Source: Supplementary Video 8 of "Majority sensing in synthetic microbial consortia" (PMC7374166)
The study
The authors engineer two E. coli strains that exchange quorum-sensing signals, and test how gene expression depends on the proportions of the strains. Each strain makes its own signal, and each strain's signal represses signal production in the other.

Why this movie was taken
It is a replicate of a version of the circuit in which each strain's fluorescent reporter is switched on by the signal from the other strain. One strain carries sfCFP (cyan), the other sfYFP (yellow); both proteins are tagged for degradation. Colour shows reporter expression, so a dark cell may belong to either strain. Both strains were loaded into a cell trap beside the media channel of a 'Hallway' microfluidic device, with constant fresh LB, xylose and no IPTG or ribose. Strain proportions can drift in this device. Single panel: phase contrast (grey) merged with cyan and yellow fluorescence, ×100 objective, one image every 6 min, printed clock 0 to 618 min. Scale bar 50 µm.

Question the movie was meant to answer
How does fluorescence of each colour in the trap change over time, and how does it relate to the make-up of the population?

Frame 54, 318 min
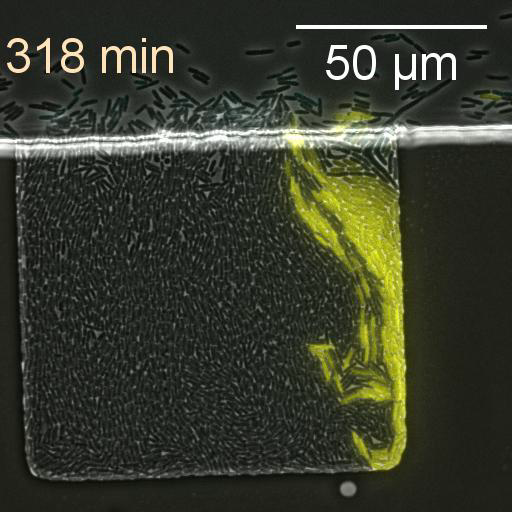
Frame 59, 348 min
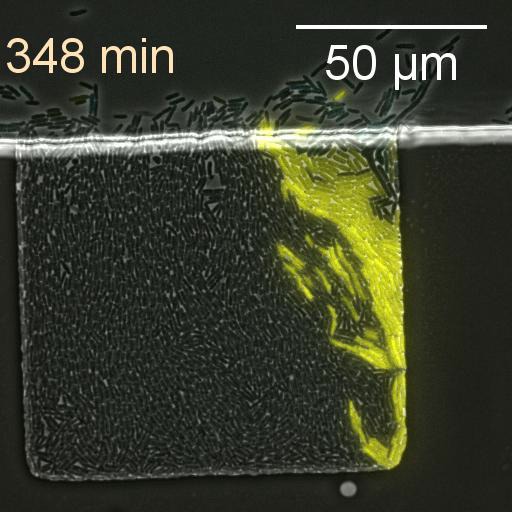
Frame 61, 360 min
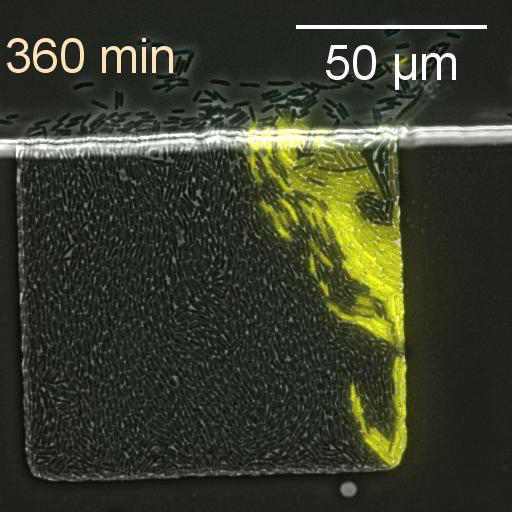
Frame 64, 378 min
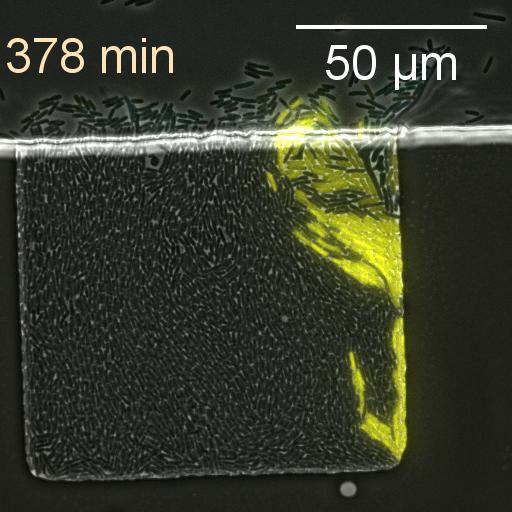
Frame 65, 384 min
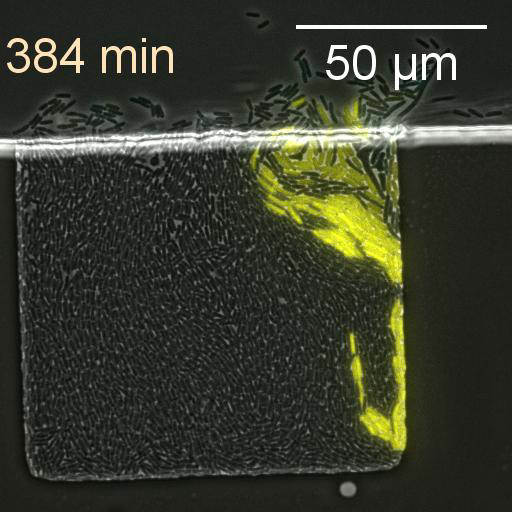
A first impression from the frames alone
A community at the exit grows inward against the trap's outflow. Seen: a loosely packed pocket at the mouth corner persists from early in the movie. From about 414 min its crosswise cells press inward, cut off successive sfYFP arms, and by 516 min occupy most of the mouth. Its cells visibly look longer and wider than those deep in the trap. Established: growth-driven flow normally expels cells nearest the opening. Inference: richer medium beside the channel, cells aligned along the mouth and wall friction may let exit cells push back, making a second source region. This would undermine the rule that only back cells found lasting lineages.

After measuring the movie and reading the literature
Bacteria at a trap's exit push back inward
In a growth chamber where dividing bacteria normally push their neighbours out of the open side, a group sitting at the exit held its place for hours and for a time moved back into the chamber against the outflow, and a similar inward advance was seen in one of five sibling movies.

What could not be tested comes first: no lineages were tracked, no divergence map was possible at 6-min spacing, and glare at the wall hides the junction with the channel. That exit cells feed themselves is therefore inferred.

In this trap dividing cells push each other towards the one open side, so cells at the mouth should leave first. The first reader saw a loose group at the right corner stay and later press inward. That part is real. The pocket is visible from about frame 22. In frames 50-83, 61% of 172 accepted corner patches (31 frame pairs) moved inward and 5% outward, with 0 of 72 false matches; the typical speed is only 0.09 um/min. Deep cells moved outward (73% of 633) and none inward. Kymographs show the two opposed streams. At frames 56-62 one dark islet at the wall expands from about 8 to 107 um2, too fast for division alone.

The advance then ends. By frames 79-84 the pocket is 25-30 um deep. In frames 84-93 the corner shows no net inward motion (7% inward, 13% outward), and after frame 93 the pocket recedes. It covers about half the mouth, not most, and its larger cells are visible but unmeasured.

Dark cells here cannot be assigned to a strain, and some come from the interior, so siblings matter. In Video 2 a yellow mid-mouth patch with no yellow on its trap side advances about 4.5 um, after an earlier retreat; its own vectors are weak, 38% inward and 16% outward. In Video 6 an isolated corner patch enlarges 3.5-fold over 192 min, but its inner edge moves under 1 um, and a second patch grows and is then lost. Of four isolated patches, three last to the end, two clearly enlarge and one measurably advances. Videos 3, 4 and 7 do not add a clear case.

Local growth at the exit is the best explanation (0.55); interior resupply (0.25) and re-entry from the channel (0.15) remain. Richer medium and wall friction are untested. The rule about back cells is not overturned: in the main movie the pocket never captures the back.

Fig. 6b pictures the Video 2 mouth band without comment. Supplementary Fig. 9 was read only as caption and axis text. The authors cite 'instabilities in the growth pattern'. The nearest opened paper, PMC13674858, simulates invaders near open ends being swept out; a lasting, at times advancing, exit group is what remains new. The authors' 2019 paper on this device is unread.

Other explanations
(a) Resupply from the interior round a dead corner: 0.25. For: interior dark cells reach the mouth at frames 63-74 of the main movie, where dark cells cannot be assigned to a strain; the fast islet. Against: the V2 mid and V6 corner patches enlarge with no same-coloured cells upstream.
(b) Re-entry or pushing by cells lodged in the channel outside: 0.15. For: crowded cells and filaments outside; V2 yellow spans the wall line. Not excluded; the wall glare hides the junction.
(c) Weakening outflow letting mouth cells relax inward: 0.05 alone. For: bright gaps mean parts of the pocket are not compressed. Against: deep outflow continues.
(d) Reporter switching or display scaling: below 0.05 for the main movie, where dark cells themselves move; it does affect V2 and V6 areas.
(e) Drift: excluded.

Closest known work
Nearest opened: PMC13674858 (passages): simulated two-strain lanes in open-ended channels; successful invasions almost always start near the centre and most invaders are pushed out of the ends. Same: confined growth with expulsion at openings. Differs: two open ends, simulated, no lasting exit group. PMC8489724 (opened, passages): agent-based model in which crosswise cells invade columns via the mother-cell position, or disordered bulk pushes laterally. Same: disorder displaces aligned cells. Differs: not from the exit. Left as new: exit patches that persist for hours, and inward advance in two movies (this one and V2). PMC10718426 (not opened, abstract opening only): 1D Moran model with expulsion. PMC6624017 (not opened): growth gradients in yeast monolayers. Alnahhas 2019 ACS Synth Biol (same device) was not returned by search and is unread; it is the likeliest prior report.

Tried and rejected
Whole-region template matching kept too few vectors for a divergence map and favours slow regions. Left mouth as a control: 4 of 1320 accepted, too few. Cell-size segmentation (1.3 pocket cells per frame) and texture-period measures failed even where a difference is visible, so their null is not evidence. The first teal mask was spoiled by yellow neighbours; a B-R mask replaced it and lost the corner cells after about frame 46. The automatic edge trace worked in V2 mid-mouth only after about frame 82 and failed at the left corner. Several literature searches returned mostly irrelevant papers. All 40 calls are used, so no test could be added at this revision.

